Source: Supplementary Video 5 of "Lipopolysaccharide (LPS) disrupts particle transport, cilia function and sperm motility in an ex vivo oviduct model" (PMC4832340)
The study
The authors take oviducts from slaughtered cows in diestrus, cut out pieces of the ampulla (middle segment), open them lengthwise and pin them flat in a dish. They examine bound sperm, cilia beating, particle transport and gene expression, with or without lipopolysaccharide (LPS), a bacterial endotoxin.

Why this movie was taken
It belongs to a small extra set of particle transport recordings (three areas, two animals) in which the orientation of the tissue was noted. Printed labels mark the uterine end (top) and ovarian end (bottom). The particles are 2.8 µm Dynabeads added to the buffer over the tissue. Single greyscale panel, no fluorescence. Treatment is not stated for this file. The transport method gives 12 frames per second for 10 s at 37 °C, which fits the 120 frames here. No scale bar or clock. One supplement note also calls "Video 5" a cilia video, but the labels fit the transport set.

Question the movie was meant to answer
Do particles over the ampulla lining move in any consistent direction relative to the two ends, and if so, which?

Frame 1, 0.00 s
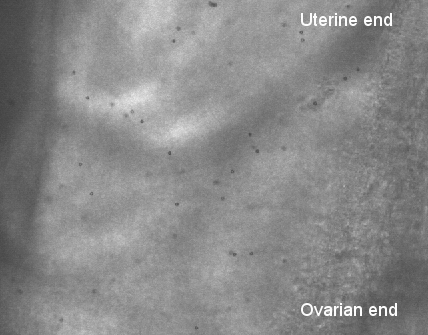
The tissue is the inner lining of the cow oviduct's ampulla, opened and pinned flat. Its mucosa is thrown into folds covered by ciliated cells and secretory cells. In mammalian oviducts generally, each ciliated cell carries many motile cilia, whose dynein motors use ATP to bend them. Planar polarity aligns their power strokes along the tube's axis, so that cilia help carry the cumulus-oocyte complex toward the uterus (PMC9680496). In living mice, fluid inside the intact oviduct runs the other way, toward the ovary, and the complex still advances on its cilia (PMC13128679), so flow over an opened lining reports ciliary drive better than whole-tube flow. The beads here act as passive tracers of that flow, so a shared heading relative to the two ends would reveal the lining's polarity. Bath drift could imitate it, and fold shape could bend it locally.

At this moment the beads are dispersed over the mucosa, mostly singly with a few close pairs. Some are crisp and others blurred, so they probably ride at different heights above the cilia, where flow speeds may differ. The broad bright and shaded bands are probably fold relief below the focal plane, while a finely granular strip along one flank is probably epithelial surface rising into focus. Individual cilia are not resolved, and a single frame cannot show whether they beat or which way fluid moves. Treatment is unstated, so LPS exposure cannot be judged.

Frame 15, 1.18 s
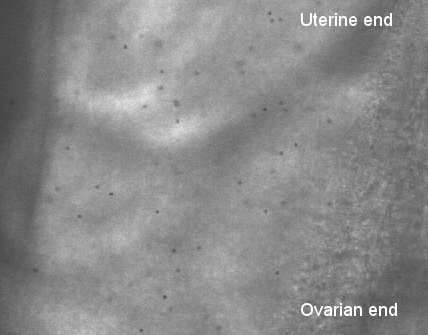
The ampulla lining is carrying fluid toward its uterine end. Beads across the field share this heading, with a slight sideways slant, while the mucosal folds stay in place, so stage movement or muscle contraction is not moving the beads. A close pair near the central fold travels more than a third of the field's height in 1.18 s without stopping or reversing. Many cilia beating out of step would average into such continuous flow, but the cilia themselves remain unresolved.

The stream is not perfectly steady. In single frame steps, for example at about 0.25 s, the close pair drops to little more than half its speed and some beads over the left fold almost stop, then all recover. A small pulsation therefore already rides on the flow.

Transport is also uneven in space: beads over the left flank advance more slowly than the central pair, while an irregular clump, probably mucus or cell debris with a bead attached, moves faster near the granular strip. Height above the cilia, fold shape or local ciliary activity could explain this. The shared heading supports uterus-directed ciliary polarity; the uneven speeds argue against a uniform bath drift, though a sheared bath current remains possible.

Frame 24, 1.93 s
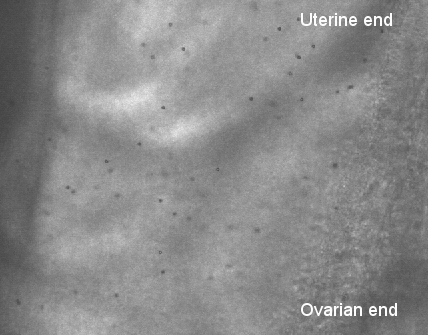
The ampulla lining keeps driving fluid toward its uterine end, and each bead holds its lane. Beads leave at the uterine edge while others arrive from the ovarian side, and none I could follow turns back or sticks. A pulsation rides on the stream: every two or three frames the whole field slows for one frame step, and some beads over the central fold stop for that step, while beads beside the granular strip lose only about a fifth of their speed. Uneven frame timing would slow every bead by the same fraction, so this is a real flow change. Because it strikes all lanes together, a disturbance of the bath explains it more simply than separate patches of cilia would.

The speed difference now looks graded across the tissue. Beads right of the central fold cover nearly twice the distance of those over the left part of it, and a small cluster beside the granular strip moves faster still, yet all keep nearly the same heading. Ciliary polarity therefore probably agrees across the folds, while local propulsion or bead height sets speed, though a sheared bath current could still look similar.

Several beads sharpen or blur as they cross the central fold, so the flow probably lifts or lowers them over its relief. Cilia remain unresolved, so their beat frequency cannot be read.

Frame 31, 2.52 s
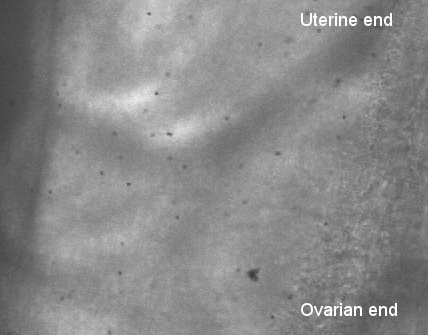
The ampulla lining's uterus-directed stream now picks up a larger load. A dark, notched clump, probably detached cells, mucus or aggregated beads, drifts in from the ovarian side, and a single bead beside it advances at nearly the same rate. Cargo much bigger than one bead is therefore carried at about the local fluid speed, without visibly snagging on the cilia, as expected if both ride in the moving fluid. Size alone thus does not explain the faster clump noted earlier.

The speed gradient persists: beads left of this clump move more slowly, and those nearer and over the granular strip move faster, still on almost the same heading. This stability fits sustained ciliary propulsion, but a steady sheared bath current would also persist.

Around the central fold, some crisp beads blur while fainter ones sharpen, which fits beads at different heights being raised or lowered together over the relief.

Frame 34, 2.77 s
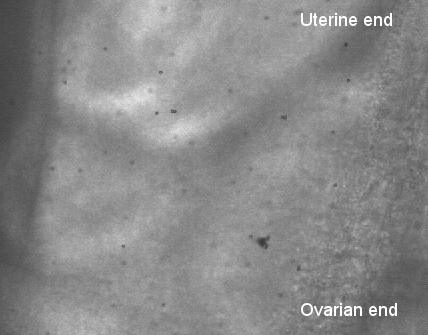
The ampulla lining keeps moving beads and the notched clump toward its uterine end, with the pulsation still on top. Midway through this interval, the close pair over the central fold and several beads to its left almost stall for one frame step, then resume. The clump and the pair uterus-ward of it slow only partly, and beads near the granular strip slow least. The dip arrives in the same frame in every lane, from the left fold to the strip, and differs only in depth. Unrelated patches of cilia would not fall into step across the whole field, so a bath disturbance is the likelier cause, and the water near the strip feels it least. At 12 frames per second neither it nor the ciliary beat is resolved.

Two beads near the ovarian edge of the granular strip lag behind one farther along it, so speed varies along the lining as well as across it. The clump barely rotates, suggesting weak shear across it.

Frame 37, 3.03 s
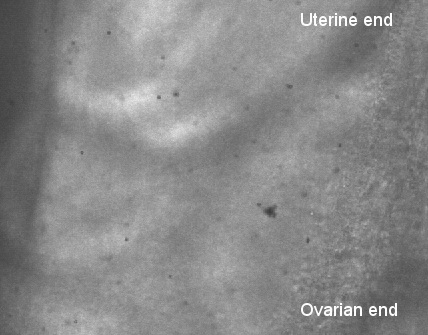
The ampulla lining keeps carrying its load toward the uterine end, and the pulsation recurs. The close pair over the central fold nearly stops in the middle frame step, then surges at about twice its opening speed. The clump and the pair uterus-ward of it slow and rebound less sharply, while beads along the granular strip barely respond. The dip returns about three frames after the last one and is again deepest where transport is slow. The push and pull is thus uneven, larger over the folds than beside the strip. A field-wide bath disturbance, damped where fluid lies close to the epithelium, could produce that pattern; groups of cilia beating nearly in step could add to it. At 12 frames per second the apparent rhythm may be an alias of a faster one.

The clump's companion bead slowly gains on it and drifts closer sideways, so the two are not rigidly tied. Sharing neighbouring lanes of the same flow is enough to keep them together.

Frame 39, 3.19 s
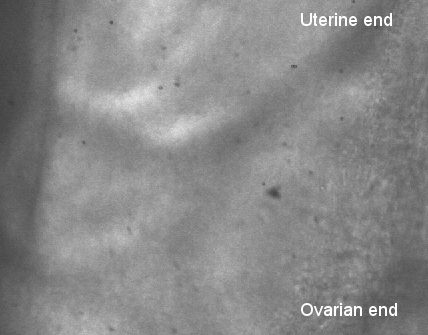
The ampulla lining keeps its uterus-directed transport going, but in the second of these two frame steps the preparation itself is disturbed. Beads slow about three frames after the last dip, which on its own would look like the pulsation returning on schedule. In that same frame, however, the granular strip, sharp and still until now, abruptly loses about a quarter of its fine contrast and shifts very slightly. A knock to the dish, stage or focus has probably begun, so this dip cannot be counted as a clean further beat.

The slowing has a spatial pattern. Beads over the left ovarian part nearly stall and slip sideways, the fold pair loses about half its speed and the clump about a third, while beads along the granular strip lose little. The disturbance again reaches the fluid near the strip least.

The clump blurs while its companion stays crisp at a similar offset. Since the tissue defocuses in the same frame, the focal plane has probably shifted, and the two ride at different heights.

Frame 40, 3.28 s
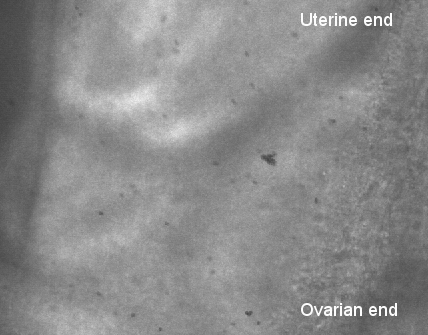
The ampulla lining's transport still runs toward the uterine end, but the sudden surge here is probably not ciliary acceleration. In one nominal frame step the clump advances about a tenth of the field, several times the central pair's average opening step, and most beads I can match over the folds jump similarly in the same direction. Beads beside the granular strip, normally the fastest, jump only about two-thirds as far. Lost frames alone would stretch every track and keep the usual order, so a bath current set off by the knock is the likelier driver, perhaps with lost frames adding to it. The folds stay in place and the strip regains most of its sharpness, so the tissue has settled while the water over it has not. The rhythm of dips should not be extended across this jump.

The focus change reveals layered traffic. The clump sharpens into a notched aggregate while its companion blurs at nearly the same offset, so they probably ride at different heights. Faint beads toward the ovarian end also sharpen, so the current probably carries cargo at several depths. Their distances above the cilia remain unknown.

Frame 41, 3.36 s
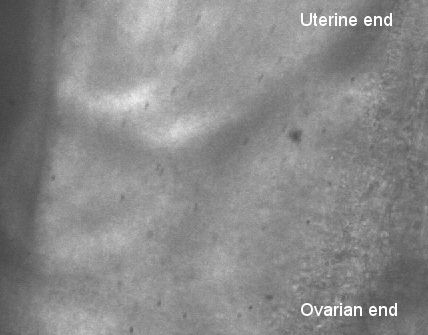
The lining's fluid still heads toward the uterine end, but a strong sideways sweep now joins it, probably from something beyond the cilia. The clump and beads around the central fold again advance roughly a tenth of the field in one nominal frame step, now moving about as far across the uterine-ovarian axis as along it. Over the left and ovarian areas, beads go more sideways than uterus-ward, yet the folds hardly shift.

The usual speed order stays upset: the once-slow left beads take long steps, while those I can tentatively match beside the granular strip move less than the clump. Fixed ciliary polarity cannot swing sideways like this, and lost frames alone would not reverse the speed order, so a transient bath current is likely, though gaps may add to it. These steps should not be used to gauge ciliary propulsion.

Many beads are drawn out along their path, so they move fast even within one exposure. The clump blurs again although the granular strip is sharp, so smearing or a change in its height is the cause rather than a focus shift.

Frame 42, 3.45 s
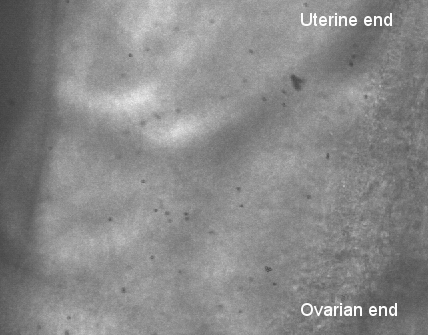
The lining's load is back on an almost straight course toward the uterine end, so the sideways sweep was brief, more like a passing bath disturbance than a change in ciliary polarity. The clump advances about a sixth of the field with almost no sideways shift, and beads I can tentatively match near the central fold make similar steps with only a slight slant. The folds stay in place.

These leaps still should not be read as ciliary speed. The beads now look compact, whereas in the previous frame many were drawn out by motion during the exposure. Compactness shows only that the fluid was slow at the instant of this exposure, which an oscillating bath would allow between fast swings. Missing frames could also lengthen the step, but they are not needed to explain it. Matches at the left edge and beside the granular strip are too uncertain to say whether the usual gradient has returned.

Many beads and the notched clump look sharper together. The granular strip's focus does not change between these frames, so the end of motion smear explains this better than refocusing. Cilia remain unresolved.

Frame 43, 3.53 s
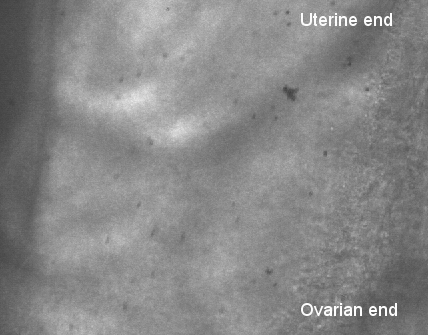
Most fluid over the lining now runs backward, toward the ovarian end, which I had not seen before. Beads over the left and central folds retreat by about a fifteenth of the field and the clump by roughly half that, while beads that had left at the uterine edge appear to re-enter. The folds stay in place, so muscle contraction is not dragging the beads.

The backflow fades toward the granular strip, where beads barely move or still edge uterus-ward. Misordered frames would reverse the fast strip beads most, and several retreating beads are streaked along their path, so the reversal is probably real. Cilia are unlikely to flip their power stroke in one frame step, so a bath current probably overrides their drive where transport was slowest. My view that the disturbance had passed was premature.

The clump now shows three lobes, so it has probably turned or tilted in the shear. This step says little about ciliary polarity.

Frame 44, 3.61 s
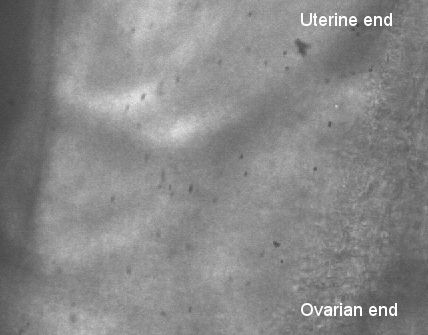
The fluid over the lining swings back toward the uterine end in a strong rebound, hardest where the backflow was strongest. Beads over the left and central folds advance roughly a seventh of the field, the clump nearly as far, and beads beside the granular strip only about half as far. The folds hold their place.

This reverses the usual speed order, which missing frames alone would preserve. A bath current sloshing back and forth over a uterus-directed stream is therefore the likelier driver, with the fluid by the strip disturbed least, perhaps because it lies closer to the epithelium. A retreat and rebound this fast would be hard to get from cilia with fixed polarity.

Many beads are streaked along their path while others stay compact, so the speed within the exposure differs from bead to bead. The clump and beads beside it move almost together, so neighbouring cargo still shares the local flow. Ciliary speed cannot be read from this surge.

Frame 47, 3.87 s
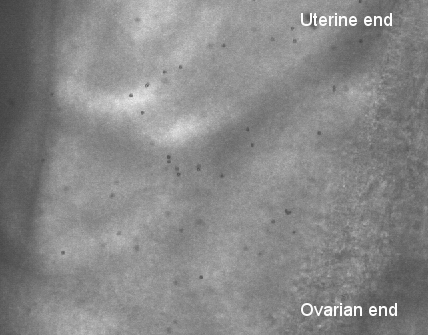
The backflow over the lining returns, weaker, and then gives way to flow toward the uterine end. In the first frame step, beads over the central-left folds retreat about a third as far as in the last reversal, the clump less, while beads at the far left and beside the strip keep advancing slightly. Two forward steps follow, the second faster for most beads and covering similar distances over the left fold, centre and strip. A shrinking backswing fits a dying bath oscillation over a persistent uterus-directed stream.

Averaged across the interval, net progress is again greatest beside the strip, intermediate at the centre and least over the central-left folds. That is the original gradient, so the underlying drive, probably ciliary, seems unchanged, although so short an average is provisional.

A few elongated marks near the central fold resolve into close bead pairs, but beads across the field also turn from drawn-out to compact as the swing dies. Most of the earlier streaking was therefore real motion within the exposure, and the granular strip's steady sharpness argues against refocusing.

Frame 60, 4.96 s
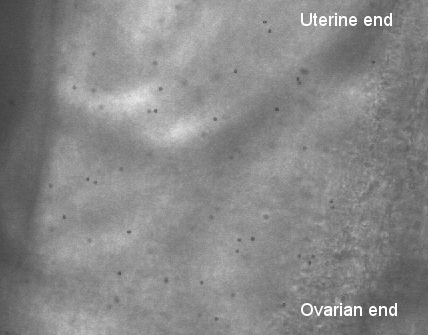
The ampulla lining regains its uterus-directed transport, but not smoothly: the bath oscillation rings down over the first half of this interval. Slow and fast frame steps alternate, and twice, near 4.2 and 4.5 s, beads over the central fold slip slightly back toward the ovary for one step before surging forward. Beads over the far left slow sharply without reversing, those nearer the strip almost stop, and beads along the granular strip keep advancing throughout. Fixed ciliary polarity would not flip for single frames, so residual sloshing is the likely cause. After about 4.6 s no bead I could follow turns back, and only milder slowings remain, including one in the last two frame steps that again spares the strip.

Averaged over these swings, the original gradient holds: beads beside the granular strip are fastest, those at the centre are intermediate, and left-fold beads cover roughly half to two-thirds of the strip-side distance. This recovery fits a persistent drive, probably ciliary, that outlasted the sloshing.

The large notched clump leaves at the uterine edge early on. A second, smaller clump that followed it travels about two-fifths of the field's height in 1.1 s, and two beads trailing it more than halve their sideways gap to it. Drifting in neighbouring layers of flow is enough to explain such company.

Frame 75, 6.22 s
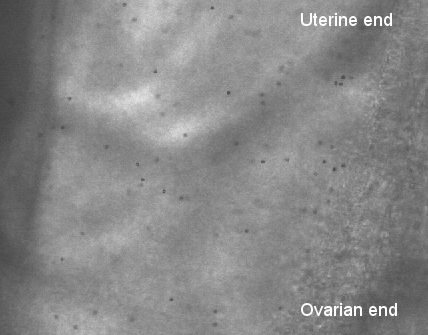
The ampulla lining sustains uterus-directed transport for another 1.3 s without reversal. The smaller clump leaves at the uterine edge, and a fresh trio beside the granular strip covers about half the field's height; a central trio covers slightly less, and trackable left-fold beads move at roughly half the strip's pace. The gradient thus holds for newly arriving beads, which fits a stable drive, probably ciliary, although a steady sheared current is not excluded.

Shear shows even between neighbours: the central trio's bead nearest the strip starts level with a companion and steadily pulls ahead. Lateral position or height could set that difference.

The trio also blurs as it crosses the central fold while a nearby bead stays crisp and the granular strip keeps its sharpness, so refocusing does not explain it; flow probably changed the trio's height.

One-step slowings recur, the first deep one near 5.2 s, and left-fold and central beads slow again over the last two frame steps to about half to two-thirds of their speed, while strip beads barely slow. This residual fluctuation still spares the strip.

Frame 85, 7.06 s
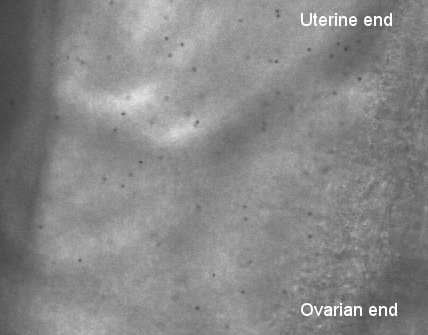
The ampulla lining maintains its uterus-directed stream for another 0.84 s, with no reversal, and a new set of beads repeats the speed gradient. A trio beside the granular strip covers about 36% of the field's height and keeps its triangular spacing, a bead nearer the centre covers about 30%, and a close pair over the central fold about 23%. Most of these tracks slant slightly toward the strip. The repeated pattern fits sustained, aligned ciliary propulsion, although a steady sheared bath current could do the same.

The graded fluctuation also recurs. Near 6.5 s the fold pair falls to under half its speed and the more central bead to about two-thirds, while the trio slows only slightly; in the next frame step the fold beads surge well past their average, and they slow again by the end. A dip followed by an overshoot looks like back-and-forth motion added to a steady stream, not a pause in ciliary work.

Two beads now cross nearly the same place on the central fold, the first crisp and the later one blurred. I therefore overstated fold relief as the cause of blurring: cargo probably travels at several heights along one path.

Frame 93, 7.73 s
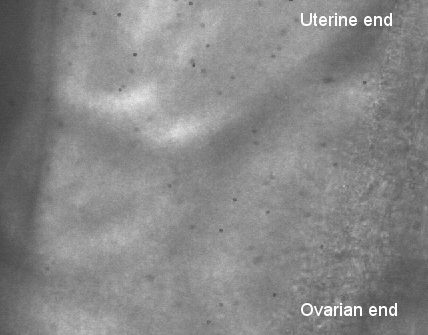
The ampulla lining sustains its uterus-directed stream for another 0.67 s, with no reversal. A dark, blurred particle or aggregate beside the granular strip covers about 27% of the field's height, a central pair and two beads farther ovary-ward about 22-24%, and a bead over the central fold about 15%. Speed thus varies far more across the folds than along this central path, which fits sustained, aligned ciliary propulsion, although a sheared bath current remains possible.

The graded fluctuation persists. Central and fold beads slow in two frame steps, three frames apart, and fall to about half their average in the second, while the strip-side load loses little. Two dips are too few to establish a rhythm, and residual bath motion or vibration explains a field-wide dip more simply than cilia falling into step.

Two neighbours over the fold exchange sharpness while keeping their spacing: one blurs as the other crispens. The granular strip stays equally sharp, so the pair probably rides at different depths and changes height together.

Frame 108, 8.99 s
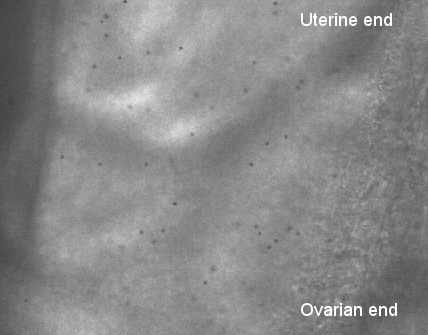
The ampulla lining sustains its uterus-directed stream for another 1.3 s with no reversal. Two central beads each travel about 41% of the field's height. If a crisp bead's image approximates its 2.8 µm diameter, that is very roughly 80-90 µm/s, a plausible pace for ciliary transport; blur enlarges beads, so the true value may be lower.

A loose group of about six beads enters from the ovarian side and largely keeps its formation, slanting slightly toward the granular strip. Over the last 0.6 s this group covers about 21% of the field, a central bead 18% and a left-fold bead 12%. Near the central fold, a trailing bead on the strip side gains on its neighbour, so the gradient holds over short distances. Aligned cilia could maintain this, though a sheared bath current remains possible.

The graded fluctuation is strongest at the start. All lanes first surge; then, near 7.9 s, some fold beads stop for one frame step, central beads drop to about half speed and strip-side beads lose only about a fifth. Later slowings are milder and hardly touch the group.

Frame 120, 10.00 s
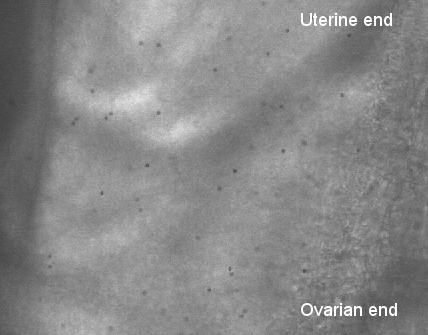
The ampulla lining ends the recording still driving fluid toward its uterine end, with no reversal. Three crisp beads beside the central fold climb past it in near-fixed formation; the two still in view each cover about 33% of the field's height in 1 s. A bead from the loose group covers about 38%, one nearer the granular strip about 42%, and two over the left part of the fold only 19%, all slanting slightly toward the strip.

The pulsation is weaker than just after the disturbance but has not gone. Near 9.4 s all lanes surge, and in the next frame step left-fold beads fall to about half their average or less, central beads to about two-thirds, and strip beads lose little; the last steps are nearly even.

Central speed per second roughly matches that at the start and in the previous interval. Leftover bath motion should decay, so this persistence favours continuing, aligned ciliary beating, with height or local activity setting the gradient. Steady convection remains possible because cilia were never resolved. Here, transport runs from ovary to uterus; LPS effects cannot be judged.

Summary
The ampulla's folded mucosa carries ciliated and secretory cells. In mammalian oviducts generally, cilia aligned by planar polarity push fluid one way (PMC9680496), and the beads here trace that flow. From 0 to about 3.1 s, the lining's fluid moved toward the uterine end while the folds stayed in place, so neither tissue drift nor muscle contraction was dragging the beads. Transport was slowest over the left and central-left folds, intermediate farther toward the strip and fastest beside the granular strip. Brief field-wide slowings rode on this stream from the start, deep over the folds and shallow beside the strip.

At 3.19 s the tissue lost focus for a moment and shifted very slightly, probably from a knock. The flow then jumped, swept sideways, reversed (3.53 s), rebounded (3.61 s) and reversed more weakly. The oscillation rang down until about 4.6 s, with fold beads slipping back for single frame steps near 4.2 and 4.5 s. This was probably sloshing of the bath, because cilia are unlikely to flip polarity that fast and the usual speed order was temporarily reversed. From about 4.6 to 10 s flow stayed uterus-directed, with milder slowings continuing to the end. Away from the violent swings, average speed in each lane was nearly the same before and after, so the drive outlasted the disturbance. Continued ciliary beating is the likeliest source, although cilia were never resolved.

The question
Yes: particles move from the ovarian end toward the uterine end, most with a slight slant toward the granular strip. For direction in this recorded area, the movie answers clearly. The frames from 0 to 3.11 s and from 4.6 to 10.00 s show it, because many beads in different lanes share the heading and newly arriving beads repeat it. The exception is about 3.2-4.6 s, when sloshing swept beads sideways and briefly backward. A companion recording with the same end labels (Supplementary Video 6) also shows uterus-directed flow in every frame step, so this area is not unique, but two recordings cannot establish the direction for the whole ampulla. For cause, the answer is partial: recovery and unchanged mean speed favour aligned cilia. So does the fact that beads beside the strip, probably nearest the epithelium, were fastest and least disturbed, since a bath current should be slowest next to the tissue. Bead height was not measured, so a steady bath current is not excluded. LPS effects cannot be judged.

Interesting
1. The lining shares one heading but not one speed: left-fold beads move at a little over half the strip-side pace. Ciliary polarity may agree across folds while distance from the ciliated surface, ciliated-cell density or beat rate sets speed. I am confident of the gradient, not its cause. Tracking beads in three dimensions with high-speed cilia imaging, then staining the same area for acetylated tubulin, would test it.

2. Before the knock, slowings recurred about every 2.4 frames, in the same frame across the whole field; afterwards no rhythm was clear. The companion recording pulses about every 2.5 frames, so the recording set-up, for example vibration, probably drives it rather than the tissue. Camera timing could contribute, but alone would slow all lanes by the same fraction, which it does not here. The rhythm may be an alias. Confidence is moderate. Recording above 200 frames per second, with beads over an inert surface as a control, would test it.

3. A multi-lobed clump travelled near local bead speed without visibly snagging, so fluid flow alone may carry large loose cargo. In living mice, by contrast, cumulus-oocyte complexes advance against fluid flowing toward the ovary and depend on close contact with cilia (PMC13128679). I am moderately confident, from one large clump. Comparing cumulus-oocyte complexes with inert beads of similar size would test it.

